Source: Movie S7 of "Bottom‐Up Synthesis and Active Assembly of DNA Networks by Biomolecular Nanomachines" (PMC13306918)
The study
The authors work with purified components in a flow cell, with no cells. Microtubules carry covalently attached primer and template DNA, and Φ29 DNA polymerase lengthens the DNA by rolling circle amplification in a tube beforehand. The microtubules are then put on glass coated with kinesin motor proteins, and ATP is added as fuel. The authors ask how motor activity affects the arrangement of the DNA.

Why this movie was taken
It is one of several close observations of DNA and microtubules in the working assay (kinesin and ATP present). DNA is green and microtubules are red. It is a confocal time series, 3.3 s between images, played at 7 frames per second. One event is shown three times in sequence: green channel only (labelled on the frame), then red channel only, then both merged, so the change of colour is not a change in the sample. No clock or scale bar is visible in the frames supplied; the tubulin concentration and polymerase incubation time for this sample are not given.

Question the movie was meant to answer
How do the DNA and the microtubules at the surface change over time, if at all, and how do the two relate in position and movement?

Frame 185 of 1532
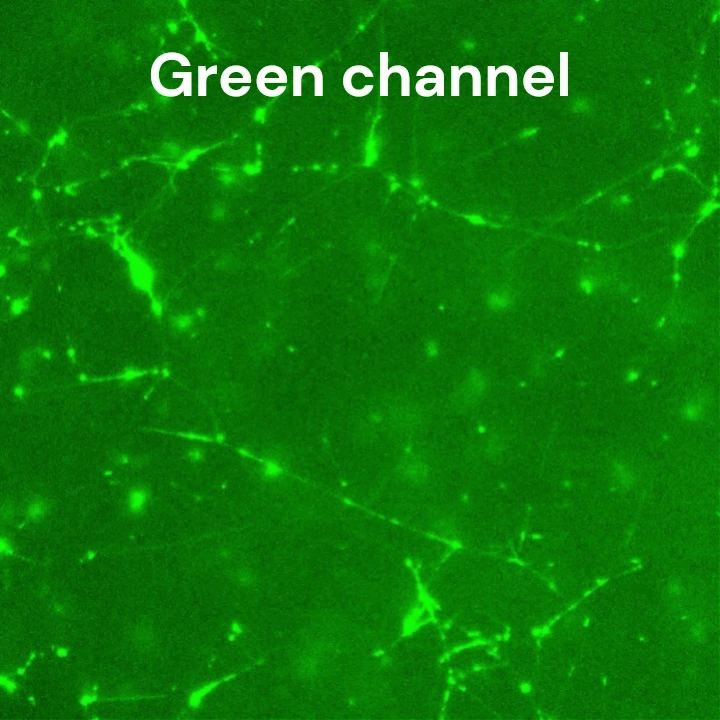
The system is a gliding assay rebuilt from purified parts. Kinesin fixed to the glass binds microtubules by its motor heads and, as it hydrolyses ATP, steps toward their plus ends, so each free microtubule is pushed along minus end first. These microtubules carry a cargo: Φ29 polymerase has copied circular templates over and over from attached primers, giving very long, flexible, repetitive single strands. Such strands normally coil compactly, but they can entangle or stick to one another, so microtubules moving apart could pull them out while microtubules meeting could gather them together. The experiment asks whether motor work rearranges the DNA this way.

Only DNA is visible here, and it is already unevenly organised. It forms dense clumps, many tapering into thin strands, and beaded lines that join several clumps into a loose, open network. The long, nearly straight strands and drawn-out clumps suggest DNA under tension, probably from motor-driven microtubules, with beads as less extended coils. However, DNA coils dotted along a microtubule could look similar, and a single frame shows no movement. Blurred spots are probably DNA lying above the focal plane, not held at the surface. The microtubule channel and later frames are needed to separate these possibilities.

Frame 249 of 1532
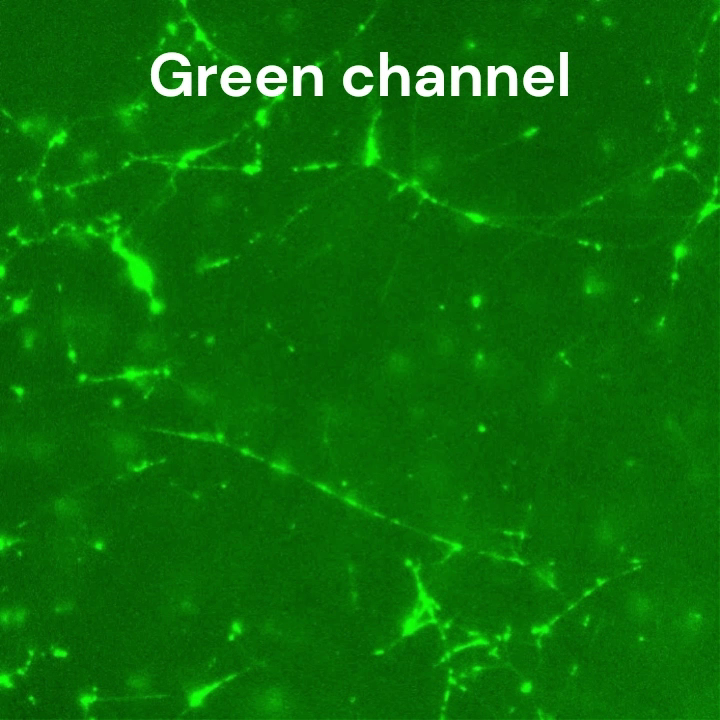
A motor-like force carries one DNA blob across the field while the rest of the network keeps its layout. The blob appears abruptly beside a knot on the arched strand of the upper network, then travels about 7 µm in a nearly straight line, at first by about 1.3 µm per image (roughly 0.4 µm/s), slowing near the end. The knot stays behind. Diffusing DNA would not keep so steady a course, so an unseen microtubule is probably hauling it; it may have been torn from the network or have landed beside it.

The large clumps and main junctions do not move, so they are probably anchored, either to the glass, by tangled microtubules or by opposing pulls that balance. Along the long diagonal strand a thick bead shrinks while neighbouring stretches become more continuous. Drawing-out under tension would do this, though DNA sliding along the strand would look similar.

The network also gains material: a short tapered strand comes into focus below the diagonal and persists, and another forms beside the largest clump. Several blurred spots shift or vanish between images, supporting the earlier view that they are loose DNA above the surface.

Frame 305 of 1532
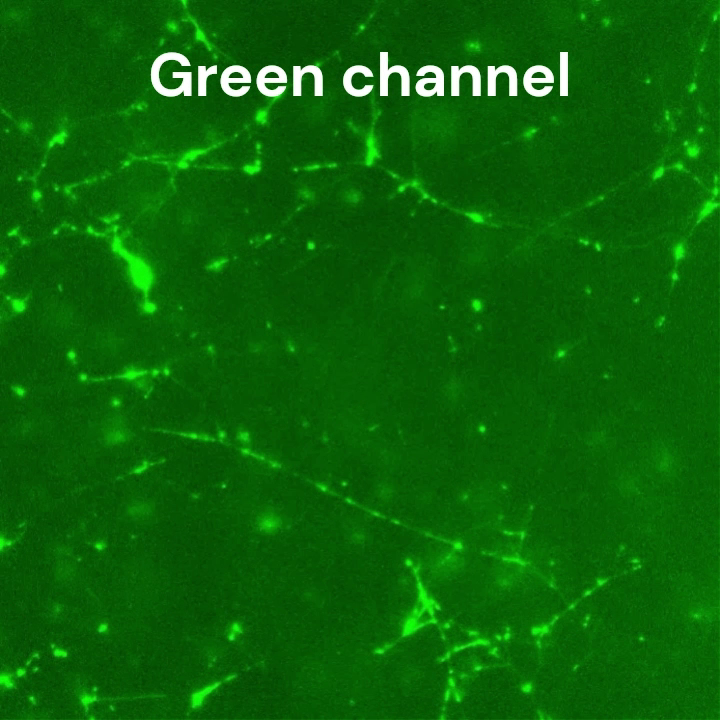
The anchored DNA scaffold barely moves over this interval. The large clumps, their junctions and both ends of the long diagonal strand stay put. The DNA blob carried earlier creeps on by less than 1 µm and then stops for good, so its carrier has probably stalled or let go. Only near the end does another blob, at the lower-left edge, begin to move away from an older deposit. The short tapered strand below the diagonal also remains, supporting its capture at the surface.

Small rearrangements continue. The largest clump's lower tail shortens and swings slightly, as a flexible tether would if its pull eased or changed direction. In the upper network some streaks become shorter, spottier or fainter, and a faint strand beside the lower branched clump is lost. Recoiling, detachment or drift out of focus could explain this, and bleaching may contribute to fading.

The thick bead on the diagonal repeatedly swells and thins while another blob appears beside the strand. This weakens my earlier reading of steady drawing-out: these are probably loose coils fluctuating or transiently touching the strand. Thermal motion could account for this without motor work.

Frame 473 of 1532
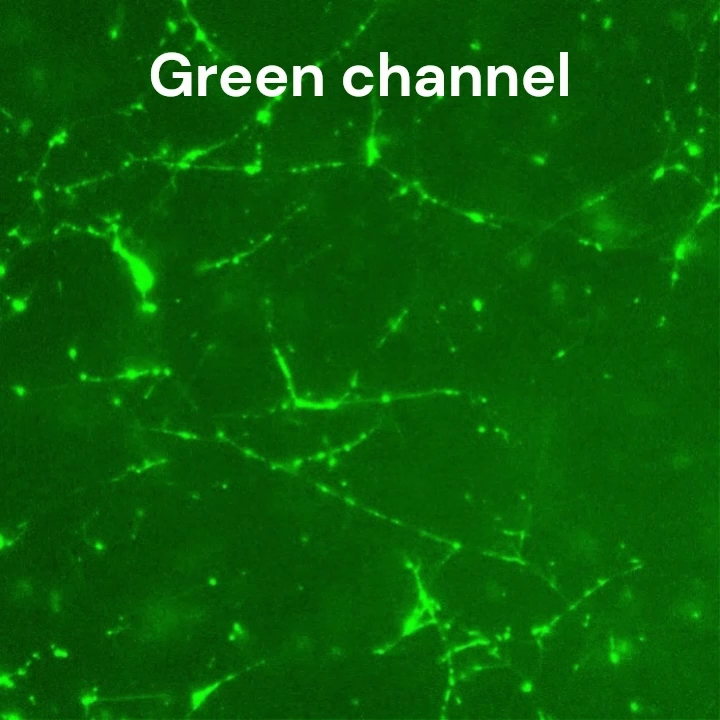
DNA arrives from solution, touches the surface and is pulled out along it, the main event so far. In the previously empty centre of the network a blurred DNA haze first hangs above the surface, then sharpens within a few images into a short piece and a thick piece. The gap between them closes, the thick piece narrows, and together they form a sharply bent strand whose long arm becomes a nearly straight line carrying a bead. The bend then barely moves. Kinesin pulling attached microtubules in different directions could draw out a landed clump in this way and stall once the forces balance; a floppy bundle settling and sticking to the glass could look similar.

Two smaller events come earlier. At the lower-left edge a compact DNA blob moves steadily away from an older deposit at about 1.3 µm per image (roughly 0.4 µm/s), leaving a beaded line behind it, and parks after about 13 µm; such a straight, even run points to hauling by a microtubule. Beside the long diagonal a blurred blob settles and spreads within a few images into a beaded branch.

Fragments near the largest clump also fill in to form a continuous track. The older scaffold stays anchored, so DNA is added by landing and then drawn into lines.

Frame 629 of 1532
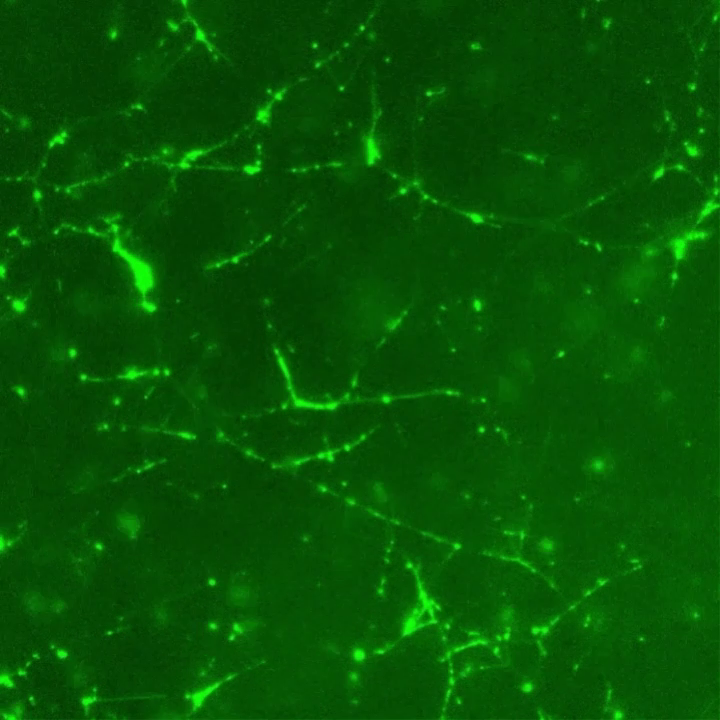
New DNA keeps reaching a stationary scaffold, and the new pieces move lengthwise before they stop. Midway through the interval a beaded strand comes into focus across the long diagonal, and with it a compact blob near the branched clump. The blob then slides about 3 µm along the strand's line in some 20–30 s and halts against the tip of the clump's side arm, while beads on the strand shift the same way. Later, a clump at the network's edge abruptly gains a thick DNA arm, which shortens toward that clump over the following images. Sudden arrival suggests landing from solution, and the directed motion afterwards suggests hauling by microtubules that this channel does not show.

The sharply bent strand keeps its corner and arm lengths, so whatever shaped it has stalled or been pinned. The branch beside the diagonal becomes straighter and less beaded, DNA thins in a gap along the diagonal, and a faint strand seems to bend toward its neighbour. Tension could cause these changes, but sticky contacts and thermal motion could too. Strands revealed where the label disappears are not new.

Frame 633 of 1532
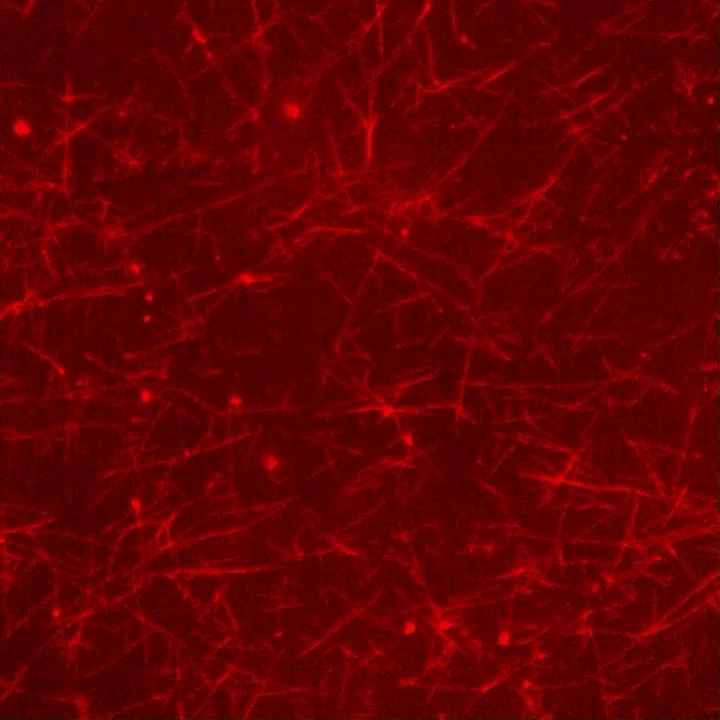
The microtubules, seen here for the first time, form a dense criss-crossing mesh that is far more widespread than the DNA. The view has switched to the tubulin channel and probably restarts the same event, so differences from the last DNA frame are not a sudden rearrangement.

Many filaments cross areas where little DNA was visible, so DNA is probably concentrated on a subset of microtubules; weakly loaded ones could fall below detection. The upright DNA clump in the upper network roughly matches a bright forked filament group, and the upper-left DNA strand also has a filament along it. The largest DNA clump has no microtubule mass of similar size, suggesting that it is mostly coiled DNA. Brighter streaks and a star-shaped junction point to bundling or overlap, by shared DNA or simple crowding.

Still DNA therefore need not mean still microtubules: lightly loaded filaments could glide unseen, which later frames can test.

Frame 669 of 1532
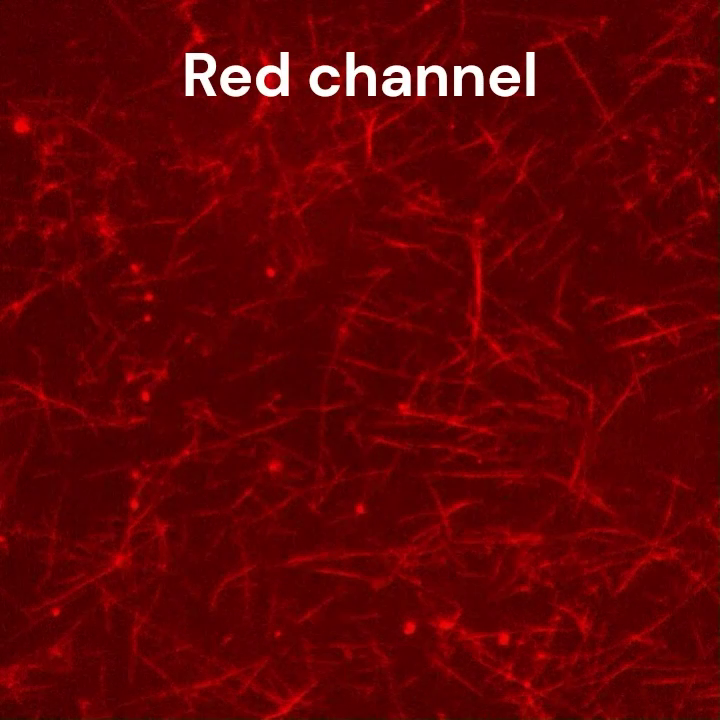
The microtubules glide and exchange almost everywhere, while a few sites stay fixed. Most of the mesh is replaced within this interval, so the still DNA seen earlier did not mean an idle motor surface; kinesin drive fits better than thermal motion. A filament attached to a bright bead drags it a short way, then departs, and the bead stays where it was left.

The fixed sites include the forked group that roughly matches the upright DNA clump, and several compact spots. DNA entanglement could pin the forked group there, though inactive motors or sticking to the glass could also hold it.

Near the centre, a long filament moves into place, bows sideways, then straightens into a brighter, lasting track. Bowing fits motors pushing behind a snagged front end, and the brightening fits other filaments joining it, perhaps linked by DNA, which is not visible here.

The star-shaped junction loses its arms, so it was probably mostly a transient crossing rather than a stable bundle.

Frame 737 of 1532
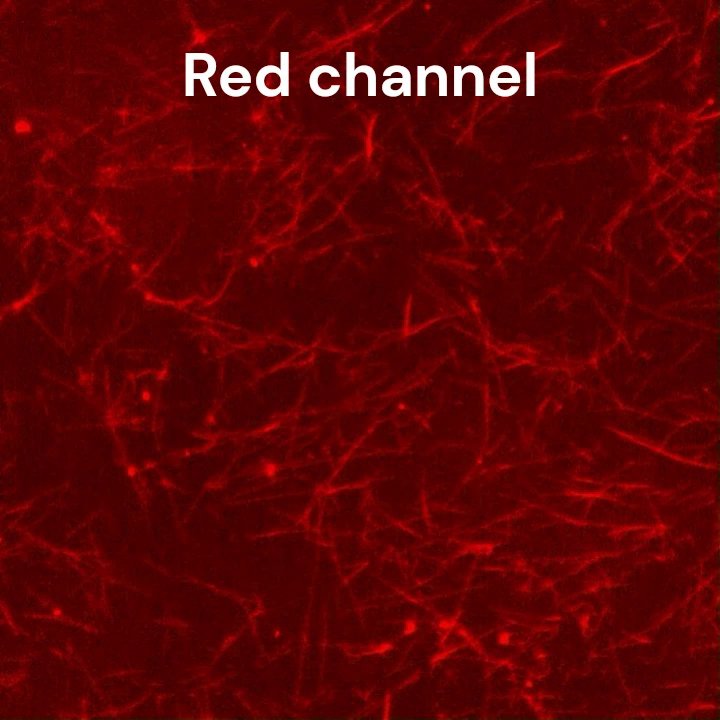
Kinesin keeps turning over the microtubule mesh while a few contact points outlast the filaments using them. The upright central track, which I called lasting, instead empties: it fades and its upper part clears, but its lower end stays a narrow meeting point from which filaments still splay. Microtubules were probably being driven through a shared path and dispersing beyond it, so overlap or weak links explain the bundle better than permanent crosslinking.

Small bright spots nearby hold their place as different filaments reach, bend at or leave them, and a second meeting point of crossing filaments appears near the centre and persists. DNA tangles could act as such snags, but inactive motors or tubulin aggregates could too; the merged channels can test this.

The forked group also stays pinned. One bead, by contrast, moves steadily before being lost from view, probably carried by a filament, and the star of filaments on the right forms and dissolves, as a transient crossing would.

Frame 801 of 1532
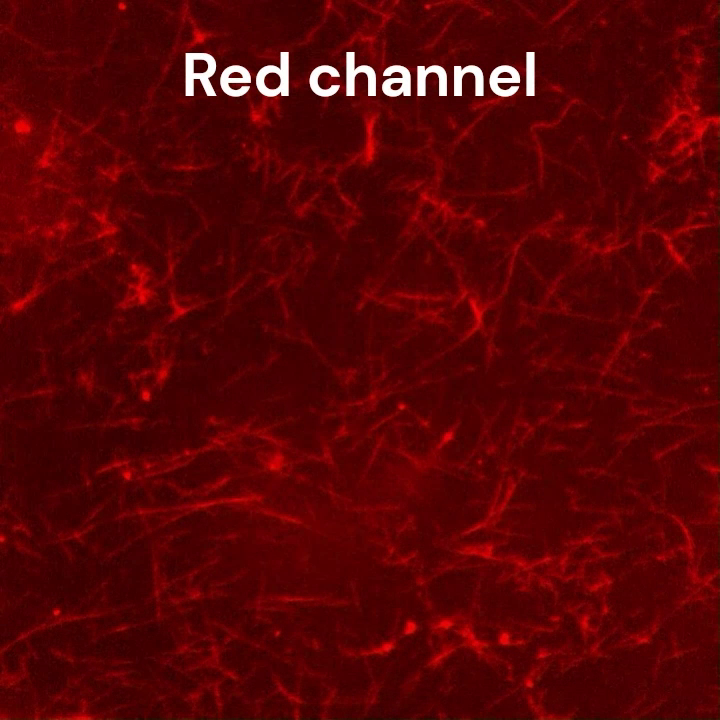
Kinesin keeps the microtubules gliding, but exchange is slowing and filaments now gather unevenly: tangles build at a few sites while the mesh thins between them. Outside the DNA-rich sites, roughly a quarter of the filament signal is replaced within 10 s, against nearly half when this channel began. One short bright piece near the centre still moves steadily along its own axis toward a stationary spot, then can no longer be told apart from its neighbours.

The meeting point right of centre persists and tightens into a compact node while its arms come and go, whereas a splayed crossing below the centre disperses. Something therefore probably holds filaments at the first, while the second was mostly traffic. Tangles also thicken at the upper-right edge and on the left, and filaments beside the still-pinned forked group become short and wavy, probably buckling as motors push them against obstructed leading ends.

DNA links could supply these snags and turn gliding into local gathering, but crowding, inactive motors or uneven motor coating could too. A bright blob appearing late near the centre may have landed from solution.

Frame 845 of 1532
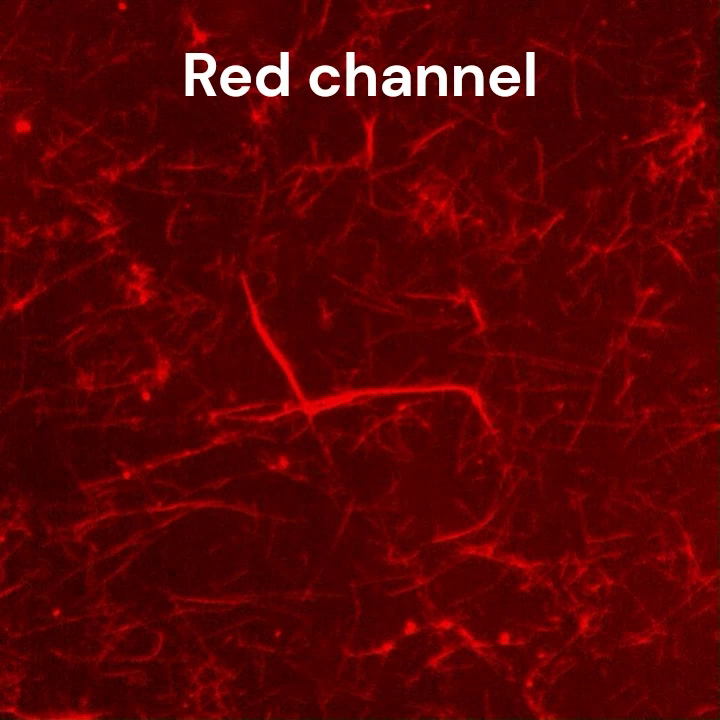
A thick microtubule bundle lands from solution and is spread onto the motor surface. It touches down ends first: a sharp tip trailing a blurred fan appears, then an arched piece beyond it, while the middle stays hazy above the focal plane. The tip creeps outward as the arch's far end moves the opposite way. The middle then quickly comes into focus and flattens into a sharply bent line with a nearly straight long arm. Kinesin pulling the captured ends apart could take up the slack and draw the bundle down; simple settling and sticking could contribute.

Last note's late blob now looks like the bundle's first contact, since it shifts toward what becomes its outer corner. The shape and sequence match the bent DNA strand seen earlier, so DNA probably binds these microtubules together. The DNA "gap" that closed was probably this raised middle coming into focus.

Around it, thinner filaments still turn over, but more slowly than before, with only about a sixth of their signal replaced within 10 s. The forked group stays pinned.

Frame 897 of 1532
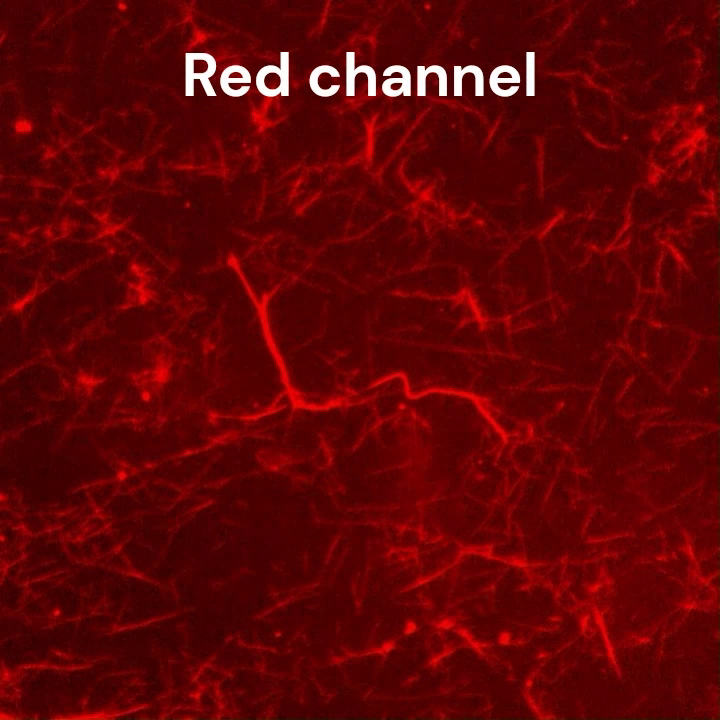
Motor forces now pull the landed bundle apart at its middle and buckle part of it. The free end of the upper-left arm creeps outward, and so does the far end beyond the outer corner, where the bend opens, as if kinesin were still hauling both ends away from each other. Meanwhile, the arm between the corners thins near the inner corner, leaving a stub there. Just beyond the thinning, the arm develops a gentle wave that steepens progressively into a sharp kink.

A taut bundle relaxing would not keep sharpening a bend, so microtubules are probably being driven forward against a pinned stretch. Weak crosslinks that let neighbours slide could explain both thinning and buckling, with DNA a candidate link. The smooth progression argues against thermal motion.

The inner corner shifts only slightly, while the forked group and the node right of centre stay anchored. The older mesh around the bundle is itself settling: only about a tenth of the thin-filament signal is now replaced within 10 s. The freshly landed bundle thus moves while much of the older traffic has stalled, which points to snagging or crowding rather than motors simply running out of fuel.

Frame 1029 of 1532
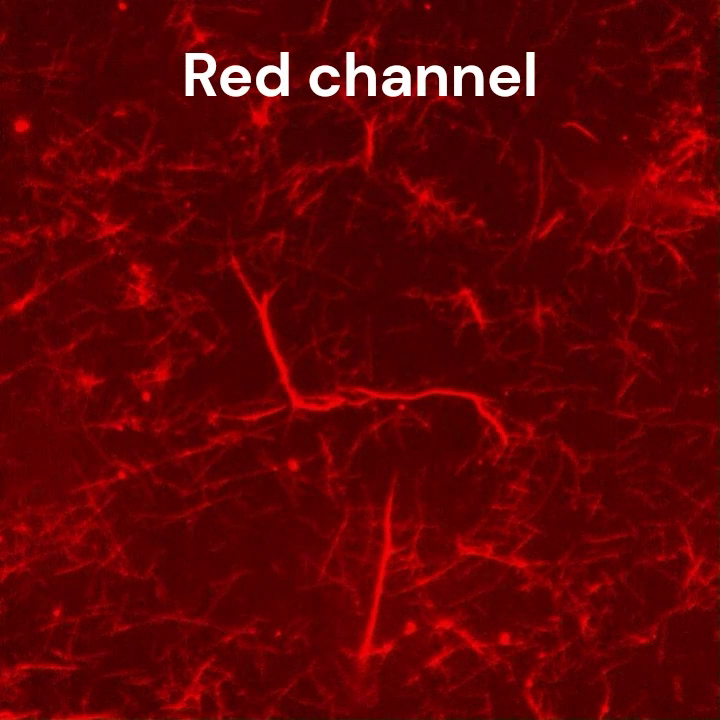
Most thin microtubules come to rest, while newly landed bundles still move. By the end of the interval only about 3% of the thin-filament signal is replaced within 10 s, and the mesh is short, bent and stationary, as jammed or snagged filaments would be; inactivated motors are another possibility. Yet early on a short bundle that has just appeared near the lower-right edge glides along its own axis and splays at its front, so fuel and some motors remain.

A second large microtubule bundle docks. A tall haze hangs below the first bundle, then sharpens into a tapered rod whose upper end comes into focus first; contact then spreads downward, leaving only the lowest end blurred. Once in focus, its upper tip moves down along the bundle's own axis by about 1 µm. Kinesin probably drives the bundle lengthwise, though settling could help. By the end it has a slight bend near side filaments, perhaps where it is snagged.

The first bundle loses its sharp kink early, and its thinned middle later becomes a continuous, partly doubled track to the inner corner. My "pulled apart" reading was therefore too strong: strands probably slid past one another and overlapped again. A new blurred fan at the upper-right edge may be another arriving bundle.

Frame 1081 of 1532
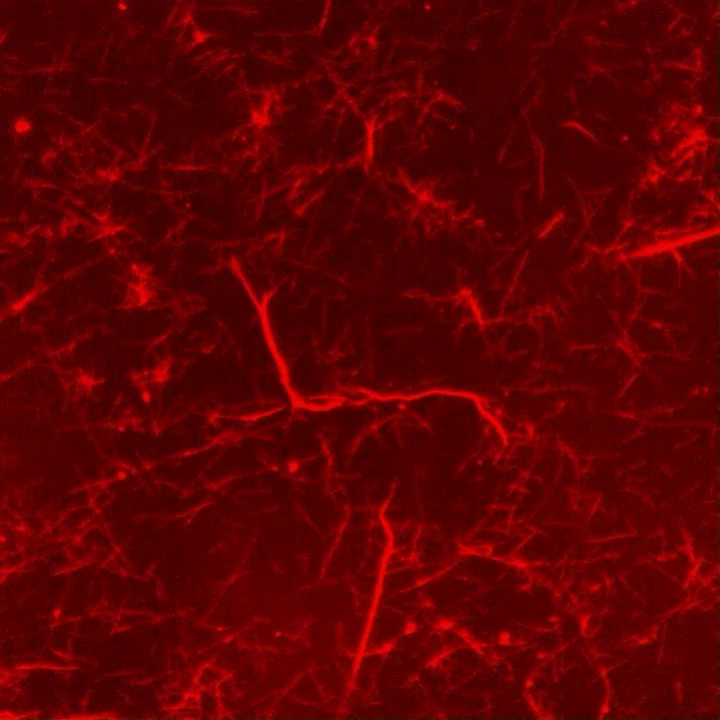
A third microtubule bundle docks at the upper-right edge, confirming that the blurred fan was an arriving bundle. It swings down as a hazy wedge, then its inner end sharpens last, leaving a straight tapered rod. Most of this happens quickly; afterwards the inner tip draws back along the rod's axis, toward the edge, by about 1.7 µm. Kinesin pulling a captured bundle lengthwise would fit, although settling could explain the docking itself.

The second bundle finishes docking as its lowest end comes into focus. Its slight bend meanwhile sharpens into a lasting kink as the upper tip shifts down toward it. Motors are probably pushing the top part against a snag near the side filaments, buckling it while the lower part stays straight.

The first bundle keeps its corners and partly doubled track, suggesting its forces are nearly balanced or it is pinned. The thin-filament mesh is almost at rest, with only a few percent replaced within 10 s. The moving bundles argue against general fuel exhaustion, so the mesh is probably held by tangling or snags, though local motor damage is possible. Filaments above the forked group were uncovered by the vanishing label and need not be new.

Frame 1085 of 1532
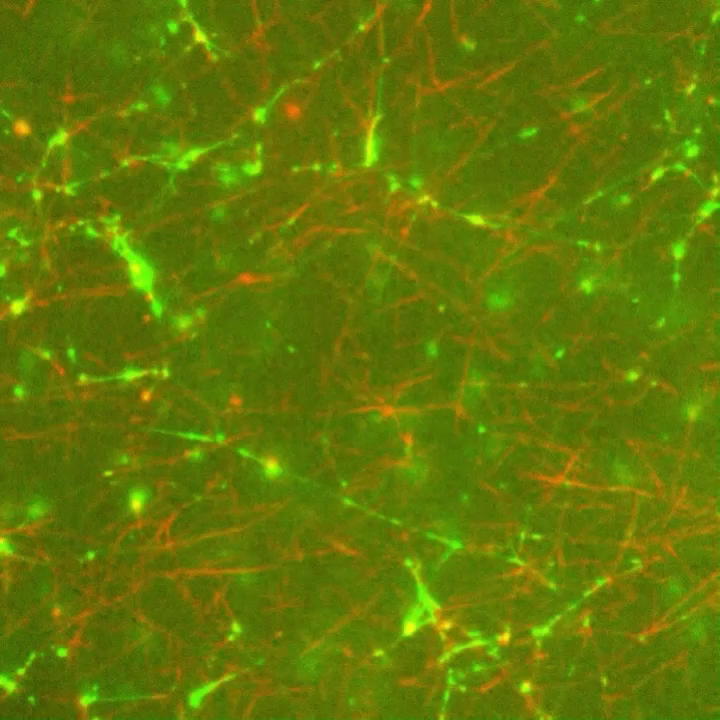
The merged view restarts the event and shows DNA and microtubules only partly overlapping, so the apparent loss of the landed bundles is a return to the time before they arrived. Most microtubules carry no detectable DNA, including the star-shaped crossing, which fits transient traffic. Weak DNA could be hidden by the background.

The DNA clumps probably act as snags. The forked group overlaps the upright clump, as suspected. The largest clump and both ends of the short strand below it have little tubulin now, yet tangles occupied these same places late in the tubulin sequence. Gliding microtubules may therefore be caught by DNA already fixed there, although shared sticky patches on the glass could also explain the match.

Much of the long diagonal strand and its short tapered neighbours lack a clear microtubule alongside. My earlier "DNA-bearing filaments" may therefore be mainly stretched DNA held at a few points, one perhaps the tubulin-containing bead on the diagonal.

